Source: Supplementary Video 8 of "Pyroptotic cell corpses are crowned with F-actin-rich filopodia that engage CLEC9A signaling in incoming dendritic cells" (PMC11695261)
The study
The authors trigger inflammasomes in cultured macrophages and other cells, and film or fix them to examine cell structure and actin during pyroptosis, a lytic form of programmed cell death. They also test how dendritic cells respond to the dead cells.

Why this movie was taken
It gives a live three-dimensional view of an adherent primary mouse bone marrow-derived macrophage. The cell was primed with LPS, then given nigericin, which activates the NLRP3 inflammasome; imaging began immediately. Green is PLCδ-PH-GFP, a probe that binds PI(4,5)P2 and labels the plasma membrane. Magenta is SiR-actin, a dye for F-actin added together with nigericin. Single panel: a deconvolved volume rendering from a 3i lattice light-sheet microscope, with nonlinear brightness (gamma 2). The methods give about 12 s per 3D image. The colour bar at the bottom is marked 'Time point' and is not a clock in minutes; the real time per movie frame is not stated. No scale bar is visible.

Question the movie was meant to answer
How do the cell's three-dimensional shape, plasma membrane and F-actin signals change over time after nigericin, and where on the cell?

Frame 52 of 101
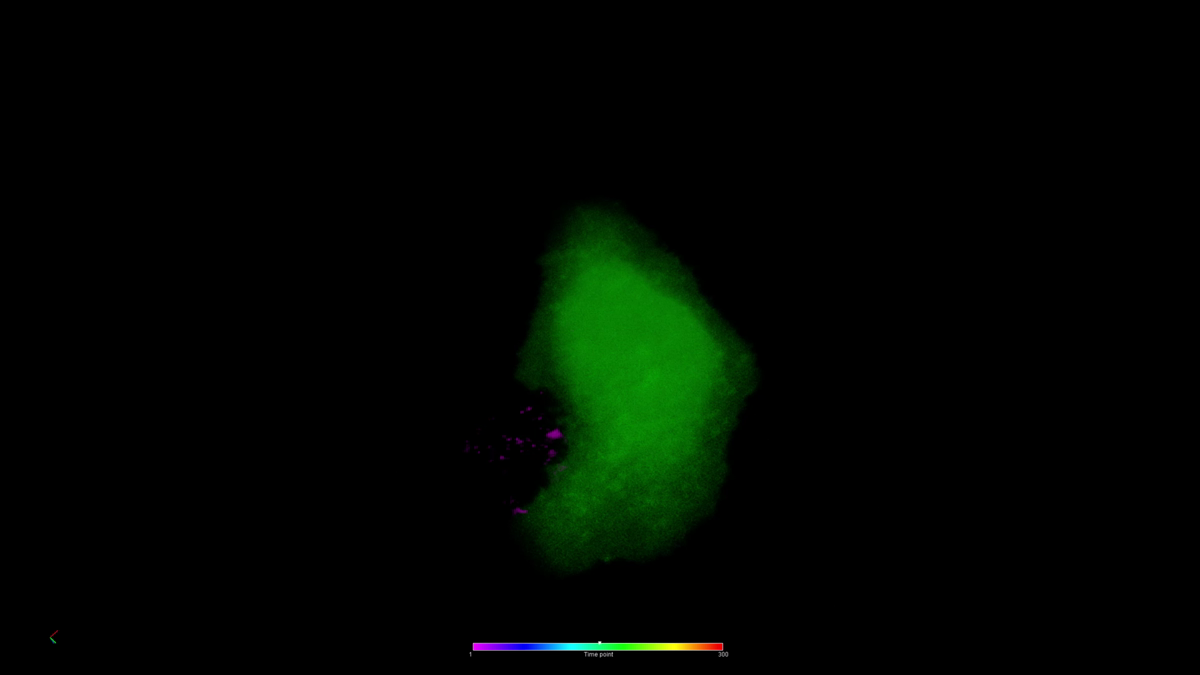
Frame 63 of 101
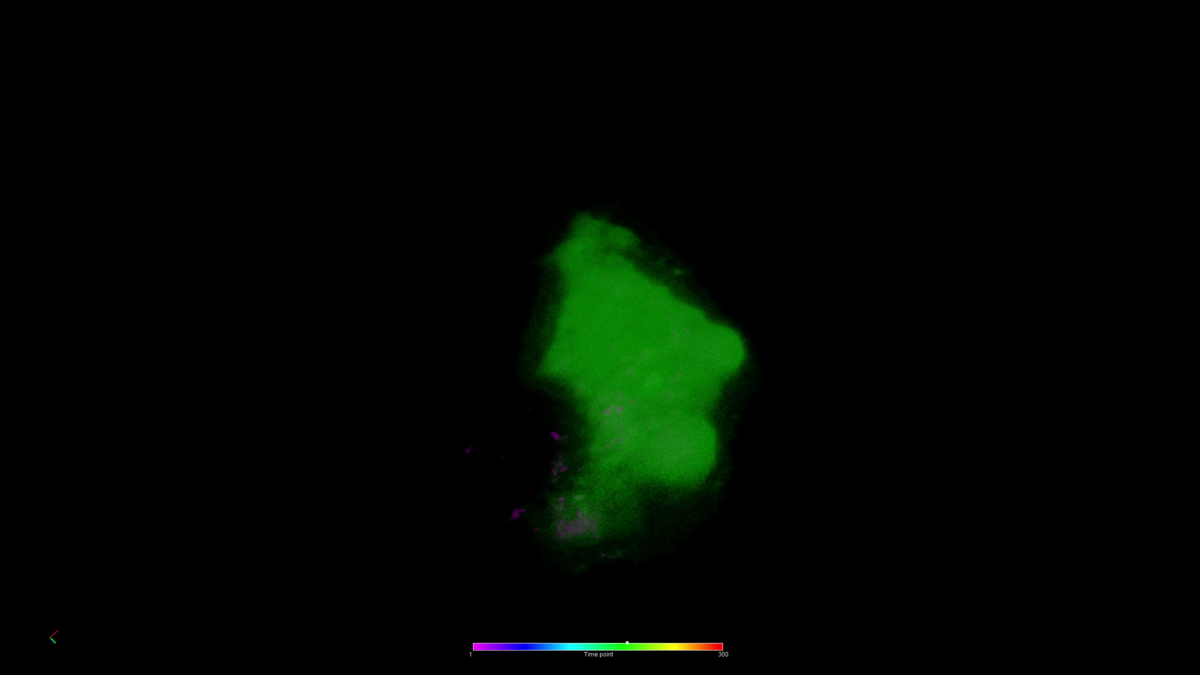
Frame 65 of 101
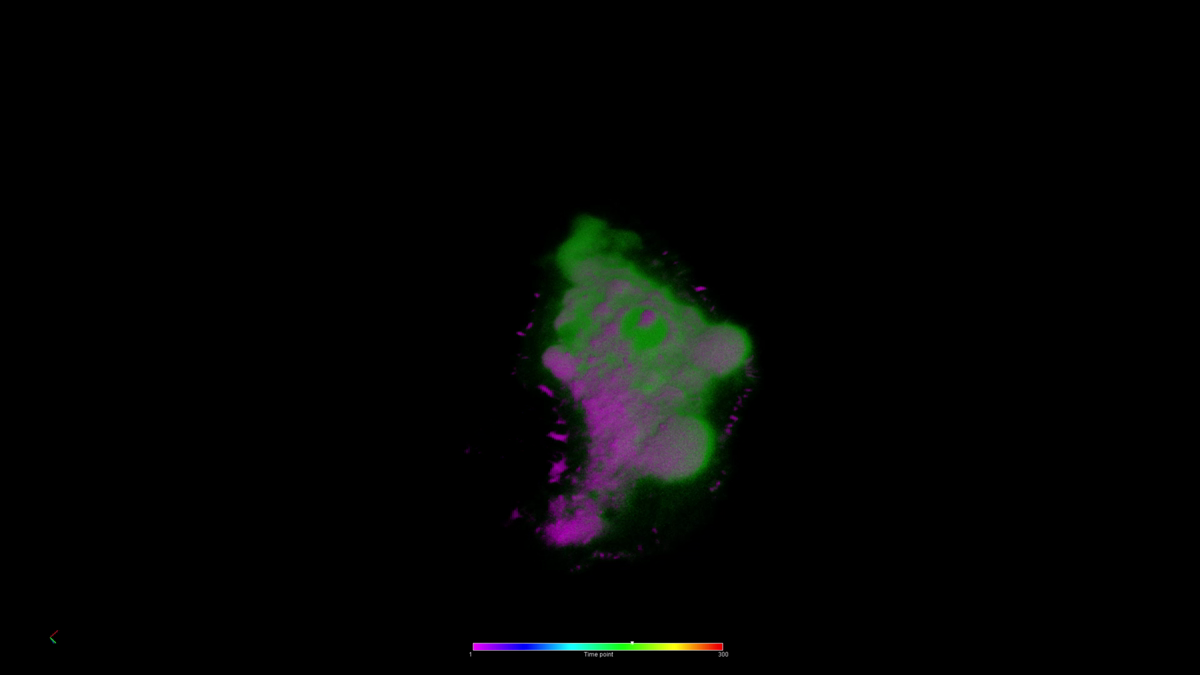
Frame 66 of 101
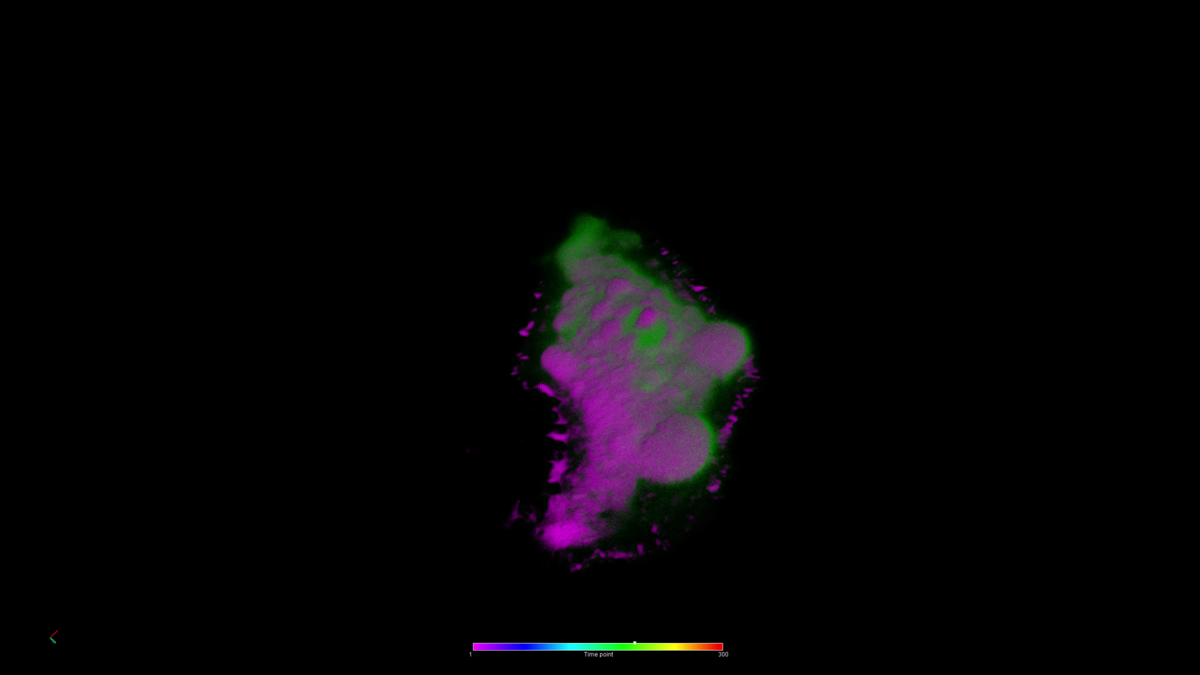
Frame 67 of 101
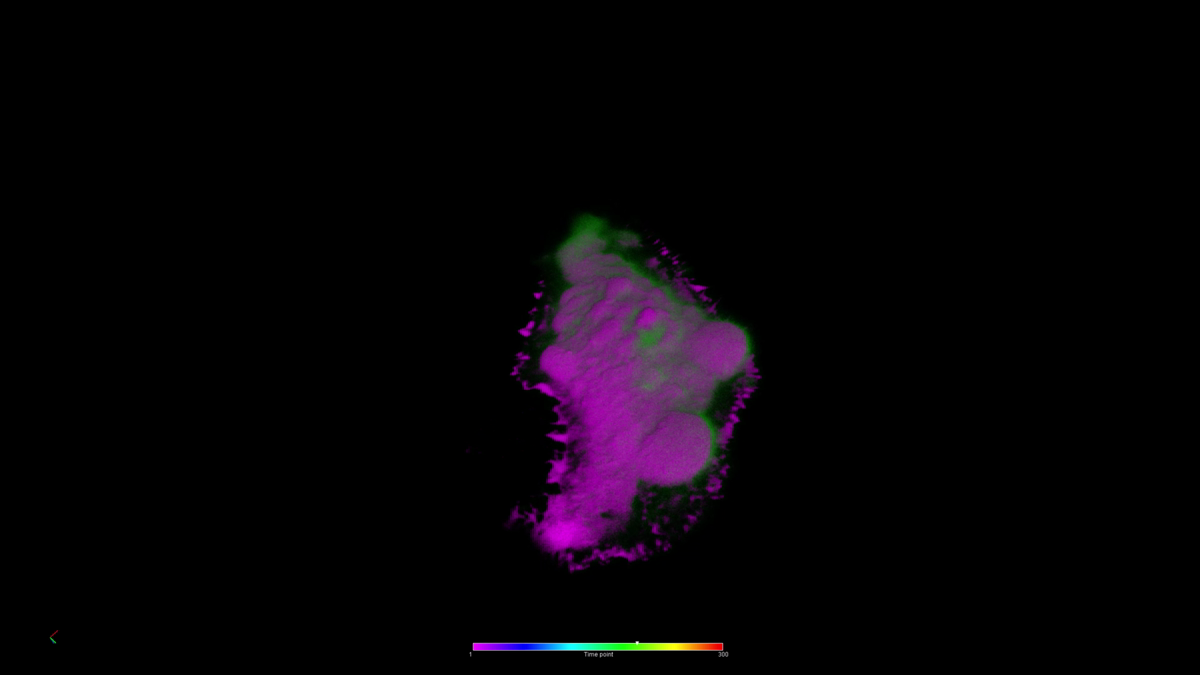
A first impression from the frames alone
Cell-wide switch from broad ruffles to fine spikes before ballooning. Seen: PH-GFP folds are still present at frames 46-49, vanish along the whole edge by about frame 50-52, and are followed by a fuzzy fringe of fine spikes through frame 61, before bulges appear at 62-63. Assuming 12 s time points and three per movie frame, this takes several minutes. Established: ruffles need branched Arp2/3 networks, whereas filopodia use bundled linear filaments. Inference: the cell may switch its actin programme (for example by Ca2+ entry or loss of Rac activity through early gasdermin D pores) rather than simply run out of energy. Some spikes are probably retraction fibres left as the thin edge empties.

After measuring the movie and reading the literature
Ruffling stops, then spikes, before dying cell balloons
A macrophage dying by pyroptosis stops waving its membrane ruffles and gains a fringe of fine spikes minutes before it balloons, a sequence the source paper already describes and labels in its first figure.

What cannot be tested here comes first: Video 8 has no calcium, Rac or formin read-out, its spike tips are too dim to track, and no membrane-labelled movie of Gsdmd-deficient or EGTA-treated cells was available. Mechanism therefore rests on the paper.

A healthy macrophage waves sheets of membrane at its border. In Video 8 these persist until about frame 48. The ridge score falls from 0.083 at frame 48 to 0.005 at frame 54; a brightness-normalised version falls later and less steeply, while two other contrast and motion measures miss the change. The outline then roughens, from 63 px to about 480 px of residue by frames 60-61. Bulges follow at frames 62-63. The observation holds, with a corrected clock: figure stamps imply about 14-15 s per frame, so about three minutes.

Ruffles gave way to a fringed edge before GFP loss in 4 of 4 membrane-labelled cells, though in Video 9 the edge breaks into beads and patches rather than clean spikes. True outgrowth beyond the old border before rupture was measurable in 2 of 4. In Video 3, outside signal rose from 77 to 3024 px and reached about 5 um. In Video 4, signal more than 15 px out rose from 315 to 3207 px, starting as ruffle contrast reached its minimum. In Video 8 the mean edge drew in by 6 px and GFP spikes scarcely passed it, although later actin signal reached up to 12 px outside. Retraction fibres may therefore make up part of this cell's fringe. Growth of this kind in the other two cells argues against energy failure and against retraction as the whole story.

The paper already reports the sequence: cells 'cease ruffling and peripheral projections nucleate outwards', with Fig. 1a,b panels labelled 'Ruffles cease' and 'Projections nucleate'. It shows that filopodia need caspase-1, gasdermin D and external calcium, do not need NINJ1, and carry Myosin-X. The reader's calcium idea is the authors' conclusion. The Rac and Arp2/3 part remains inference, as does a shared cause for ruffle arrest, which I did not find tested in the passages and figures read. 

What remains is small: Fig. 4a(i) skips this cell's transition. Verdict: real, repeated, already in the source paper, low interest.

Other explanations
1. Retraction fibres exposed as the thin margin empties. For: Video 8 edge moves in about 6 px and spikes fill the old footprint; the paper sees such fibres on apoptotic Gsdmd-/- cells. Against: outward growth in Videos 3 and 4 and actin up to 12 px outside in Video 8. About 10% as the whole story across cells; about 50% that it contributes in Video 8.
2. Energy failure stops actin turnover. For: would stop ruffling. Against: spikes then grow about 5 um in about 3.5 min in Video 3. ATP not measured. About 7%.
3. PI(4,5)P2 or probe loss hides ruffles optically. For: Video 8 band GFP falls 40.7 to 23.0 over frames 48-61; Video 4 band falls 108 to 90 over frames 191-207. Against: in Video 3 it falls only 47.7 to 46.5 over frames 16-21 as spikes appear. About 5%.
4. Deconvolution, gamma or bleaching artefact. Against: Airyscan movies show the same order. About 2%.
5. Rac-off or Arp2/3-to-formin switch. Compatible with all movies, untested; about 30% as part of the mechanism.

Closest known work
PMC11695261 (source paper, the only paper opened): same sequence, cell type, trigger and probe, with gasdermin D and calcium tested for filopodia. Left as new: only the unplotted interval of this lattice cell and the corrected timing; why ruffles stop is untested in what I read.
PMC8042924 (search abstract, not opened): lattice light-sheet imaging, Rac1 activation must be continuous for ruffling; no cell death.
PMC4713067 (search abstract, not opened): Rac1 and Arp2/3 inhibition alters growth-cone lamellipodia; no pyroptosis.
PMC13345548 (search abstract, not opened): calcium-calpain-ALIX links gasdermin D pores to terminal membrane damage; no ruffle-to-filopodia claim in the opening shown.

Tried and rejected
Wrong crops in checks and a failed import; none is used. Relative contrast SD and frame-to-frame motion in the Video 8 band did not detect ruffle loss. The Video 3 ruffle score was noisy and not decisive: 0.0091 (frame 16), 0.0026 (19), back to 0.006 later; ruffle loss there rests on eye and the paper's labels. The time-bar pointer could not be read. Spike tips were not tracked individually. The Video 9 transition was viewed but not measured.

